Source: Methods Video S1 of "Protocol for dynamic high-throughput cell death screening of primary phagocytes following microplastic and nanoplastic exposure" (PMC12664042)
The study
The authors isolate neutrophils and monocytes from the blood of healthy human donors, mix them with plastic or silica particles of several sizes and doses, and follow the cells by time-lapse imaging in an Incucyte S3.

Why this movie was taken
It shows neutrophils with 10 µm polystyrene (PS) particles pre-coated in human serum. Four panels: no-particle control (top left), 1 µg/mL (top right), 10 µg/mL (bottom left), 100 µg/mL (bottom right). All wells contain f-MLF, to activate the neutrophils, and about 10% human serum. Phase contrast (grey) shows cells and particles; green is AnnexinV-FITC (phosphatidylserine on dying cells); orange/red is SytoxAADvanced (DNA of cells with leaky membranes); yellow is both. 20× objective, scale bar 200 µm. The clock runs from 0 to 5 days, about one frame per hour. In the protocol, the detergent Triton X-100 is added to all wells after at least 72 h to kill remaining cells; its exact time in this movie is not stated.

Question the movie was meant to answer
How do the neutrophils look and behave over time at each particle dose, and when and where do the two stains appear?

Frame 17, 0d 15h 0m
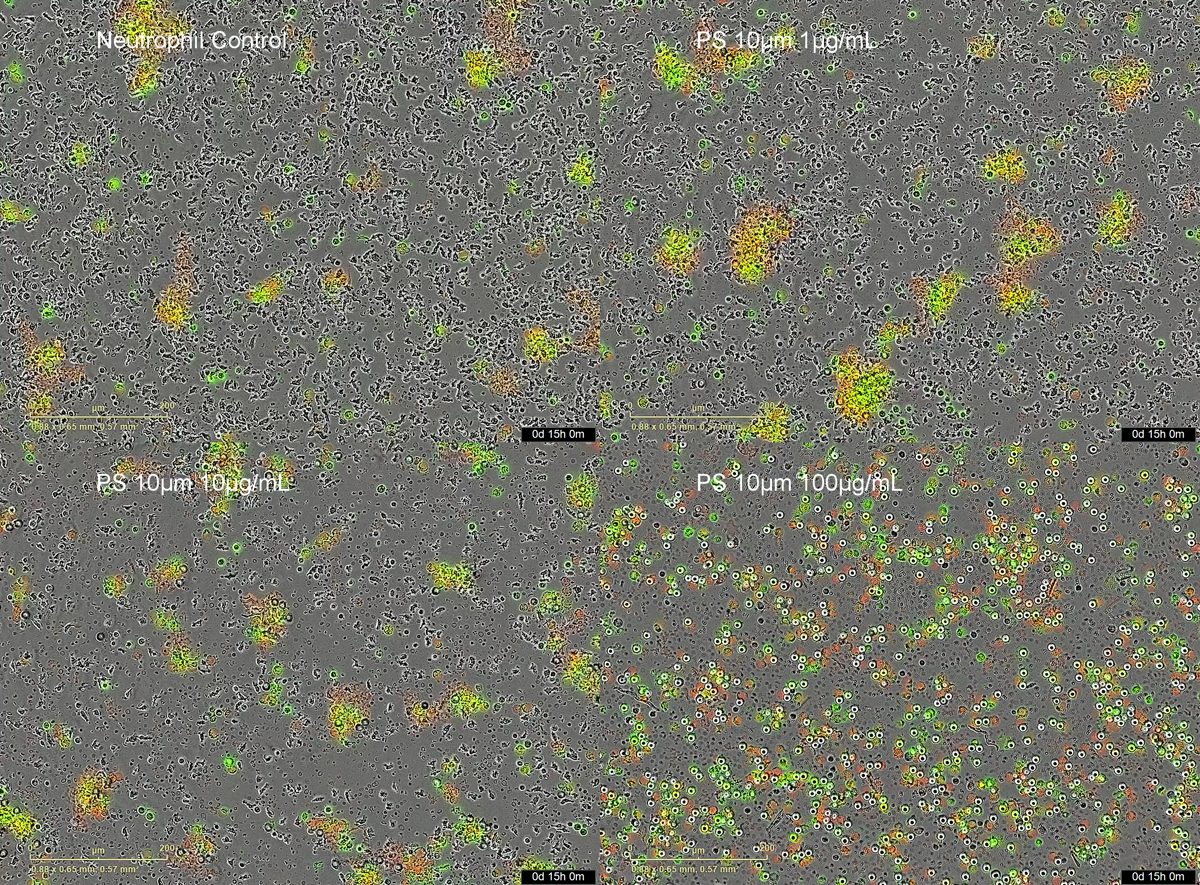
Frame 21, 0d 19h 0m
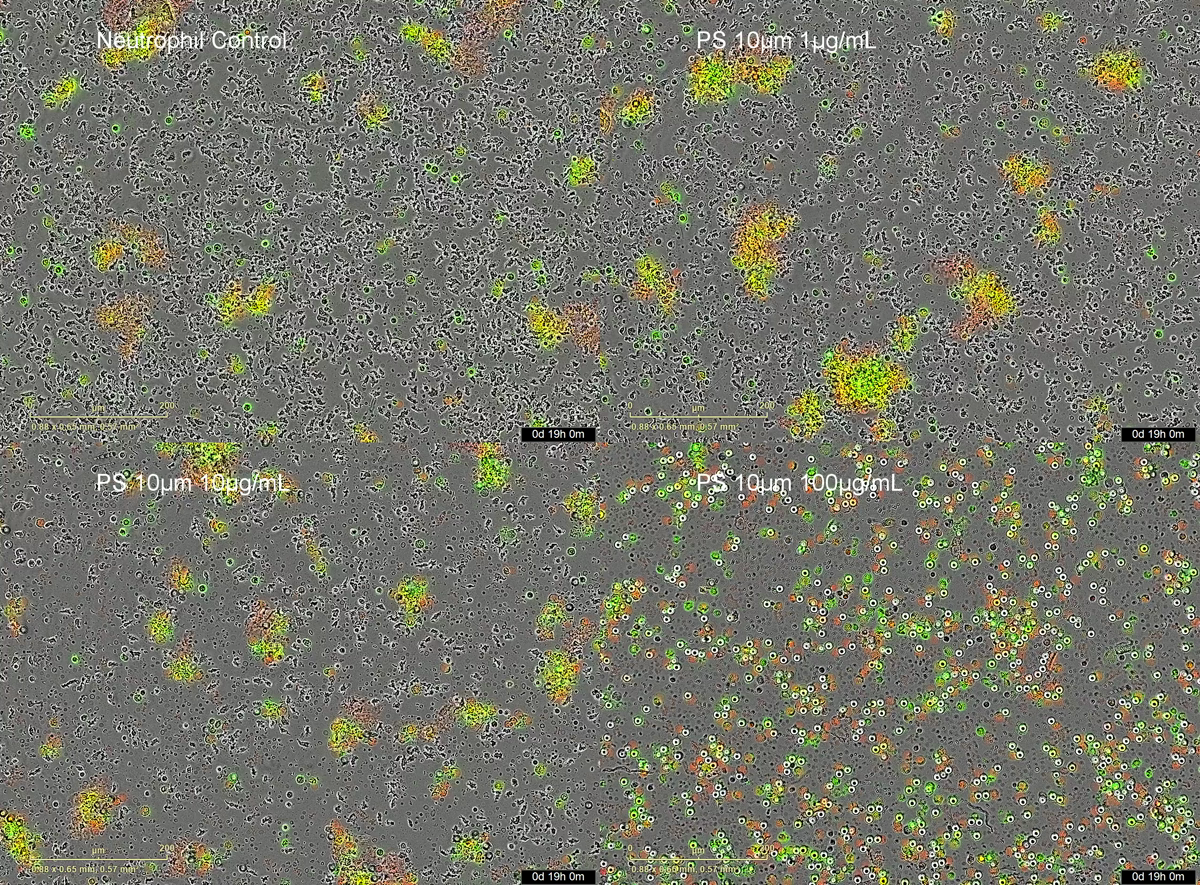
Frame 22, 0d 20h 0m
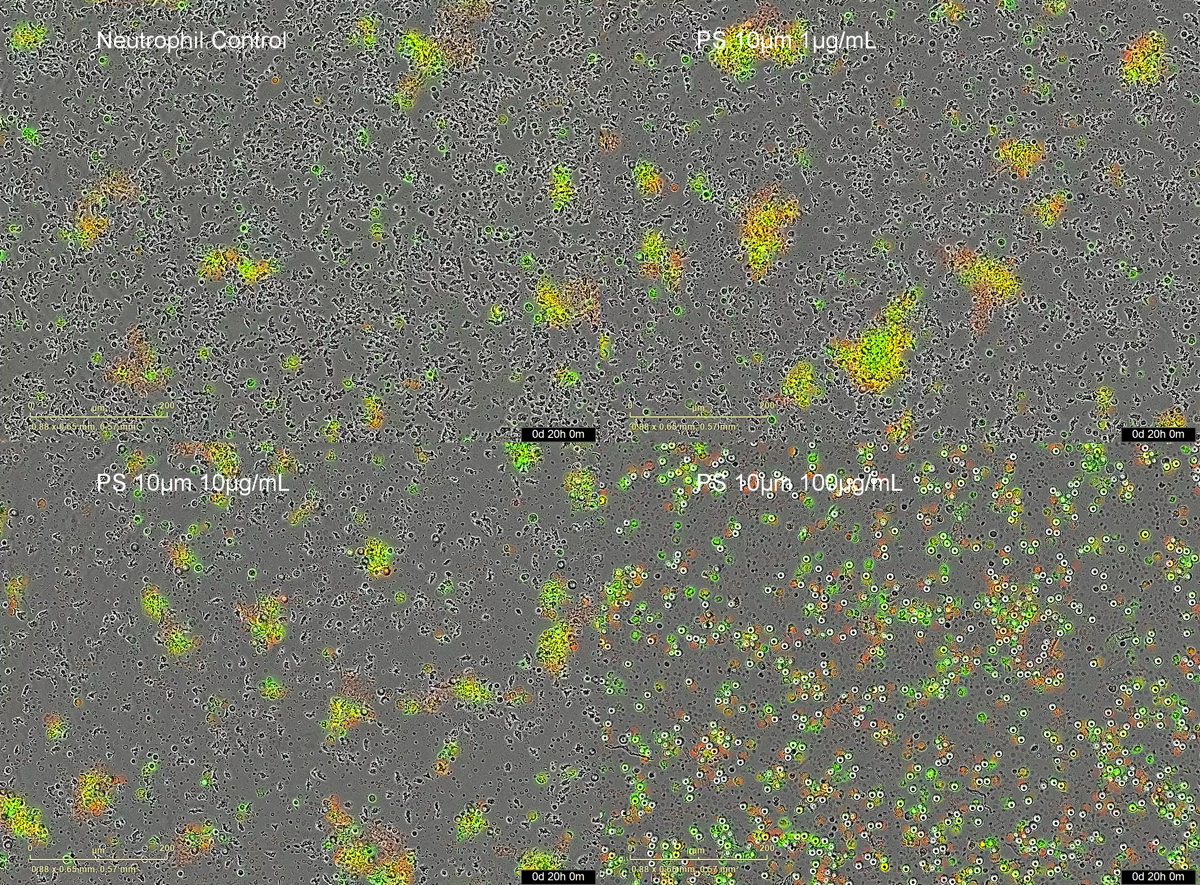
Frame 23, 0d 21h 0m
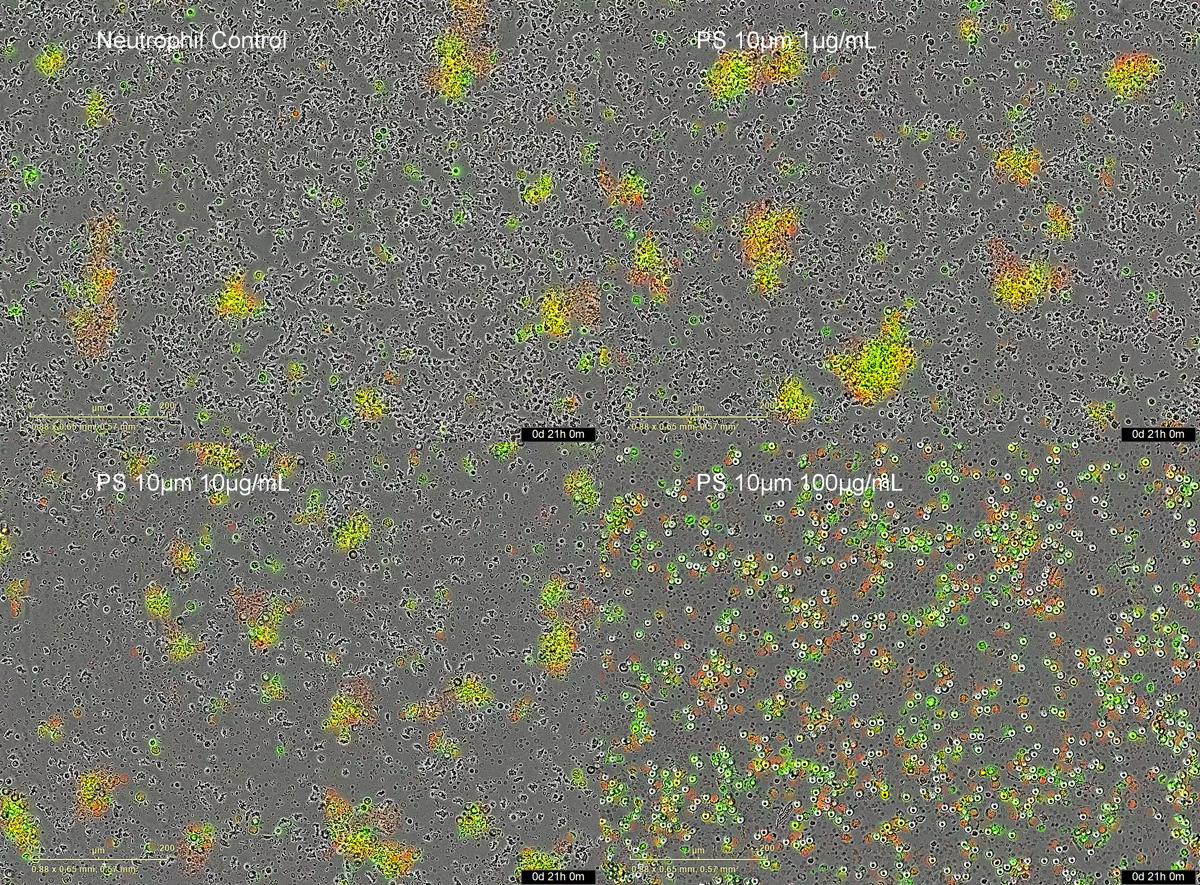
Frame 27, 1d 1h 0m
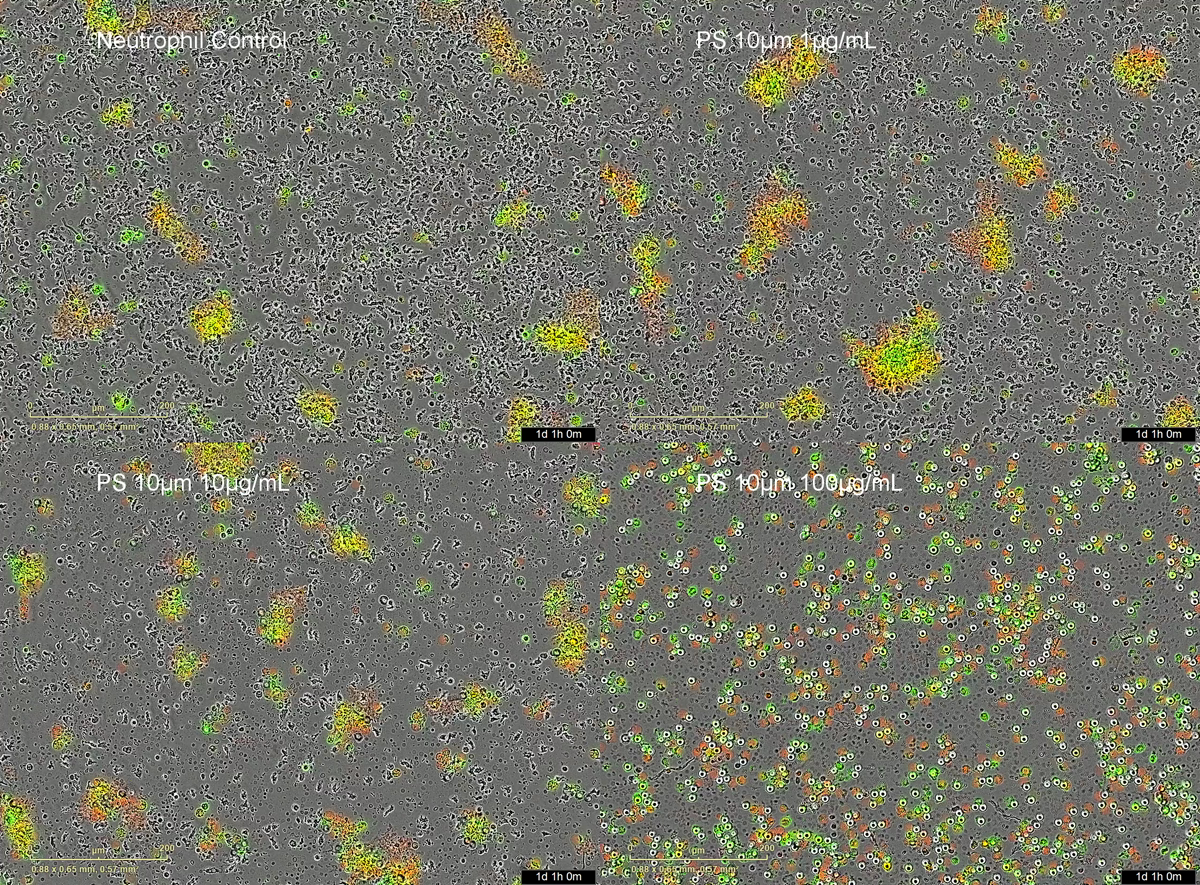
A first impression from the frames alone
Dead-cell clumps travel, turn, fuse and split on divergent paths, as if hauled by living cells. Seen: within one well, clumps move in different directions by up to 100 µm or more in a few hours, reverse, rotate and fuse while neighbours barely move. At 100 µg/mL, where cells are dead, remains keep their arrangement apart from whole-field offsets. Known: neutrophils swarm toward and aggregate around damaged cells. Inference: neutrophil traction probably consolidates corpses on a flat surface for nearly two days. Macrophage-like cells, sticky DNA and local flow remain alternatives.

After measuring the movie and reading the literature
Clumps of dead-stained neutrophils wander, join and split
In a five-day film of human neutrophils, clumps stained as dead wander apart, turn, join and split for about two days before freezing; living neighbours may be moving them, but the film does not show what supplies the force.

What moves the clumps cannot be settled here: there is no inhibitor, no live-cell label, no dead-only well with similar clumps, and only hourly frames. That the clumps move is clear.

Neutrophils crawl, age and die in these wells, and bright clumps carrying both death stains lie among the unstained cells. The first reader said the clumps travel, turn, fuse and split on separate paths. I confirmed that in named examples: one long move, two fusions, one split and one turning clump. In the 1 µg/mL well a clump moved 98 µm in two hours while two neighbours moved about 10 µm, then joined a larger clump; another shed a fragment. In the no-particle control two clumps became one at frame 39.

To exclude stage offsets I counted pairs of clumps whose mutual displacement exceeded 10 µm in an hour. At frames 11-19 this was 16 of 17 pairs in the control, 29 of 41 at 1 µg/mL and 20 of 79 at 10 µg/mL; at frames 53-69 it was 7 of 75, 0 of 251 and 0 of 1294. So clumps wander, then freeze, and wander less at higher dose. The early control figure rests on three frames, and each dose is one field. At 100 µg/mL the remains hold their arrangement to within 0.6 µm, though heavy beads may pin them.

Is it hauling by living cells? For it: clumps touch crawling cells, and in the 1 µg/mL well neighbouring clumps take unrelated directions over 59 pairs within 400 µm, against one smooth flow. Against it: my first strong link between clump speed and cell motility was partly circular, because the texture measured included the clumps. With stained areas masked, unstained cells rearrange fully each hour in all three wells to frame 40, while clump speed already differs between wells. In the control, clumps are nearly still at frames 53-69 although neighbours still rearrange, and once time is removed the control shows no link. Live cells inside the clumps, or loose aggregates that gradually stick, explain the early freeze as well. I put living neutrophils outside or attached to the clumps at about 55%.

The monocyte movie shows similar wandering that declines with time, on fewer accepted tracks.

The paper mentions clumping as a nuisance, calling it specific to plastic although its own control clumps; Figures 6, 8, 9 and 10 and the supplement show no clump motion. Swarms around dead cells are known. Unanchored clumps wandering for two days is a modest new case.

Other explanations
(a) Mixed swarms: live cells inside the clump carry its stained members, and freeze when they die. About 20%. For: explains clumps stopping before outside cells. Not separable in the overlay.
(b) Loose aggregates moved by fluid motion that settle and stick with time. About 20%. For: freezing before the neighbours stop. Against: uncorrelated directions in one well (59 pairs), splitting and bending. Small-scale eddies are not excluded.
(c) Contaminating monocytes or macrophages as haulers. About 5%; Methods require about 90% purity.
(d) Stage or field offset: rejected for relative motion, since pair displacement is immune to it.
(e) Clumps gaining and losing stain in place: unlikely for the 98 µm move, area steady within 7%; not excluded for each tracked step.
Slower clumps at 1 and 10 µg/mL may also reflect anchoring beads, fewer live cells or larger attached aggregates. The 100 µg/mL well is a weak control because heavy 10 µm beads may hold remains still.

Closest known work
Nearest opened: PMC10777075 (in part): in vitro neutrophil swarms on fixed bacterial-particle spots, Sytox-positive cells inside, death followed by re-accumulation. Same: living neutrophils gather around dead ones in clusters. Different: anchored targets and hours; here unanchored stained clumps wander, join and split for about two days. That motion is what is left as new.
PMC7372224 (opened in part): zebrafish neutrophils cluster on contact with necrotic tissue; no wandering of dead clumps in passages read.
PMC8298094 (opened in part): debris and chromatin in zebrafish swarms; same limit.
PMC6043642 (opened in part, review): aggregated NETs at high density, little known of how aggregation is regulated.
PMC10787834 (opened in part, review): neutrophils engulf apoptotic neutrophils; single cells, not clumps.
PMC10980821 (abstract in search only): NETosis spreads with density.
PMC12664042 (opened in part): same movie, clumping only.
Ten searches of the open-access set found no report of such motion; the paper's own parent study was not found there.

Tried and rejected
(1) First template matching: control at chance, dropped. (2) Raw neighbour direction correlation, 0.89 at 10 µg/mL, reflects field offsets; replaced. (3) Whole-field speed-motility link, rho -0.94; frame-level partial on time -0.59 over 232 frames but -0.17, p=0.19 in the control; with stained areas masked -0.38 over 235 frames and 0.08, p=0.55, in the control. The claim that clumps stop as neighbours stop is withdrawn. (4) Size dependence of speed: control -0.53 and -0.44 in two bins, mostly weak elsewhere. (5) Low-score matches at 100 µg/mL came from jumps beyond the search range; replaced by registered blocks.

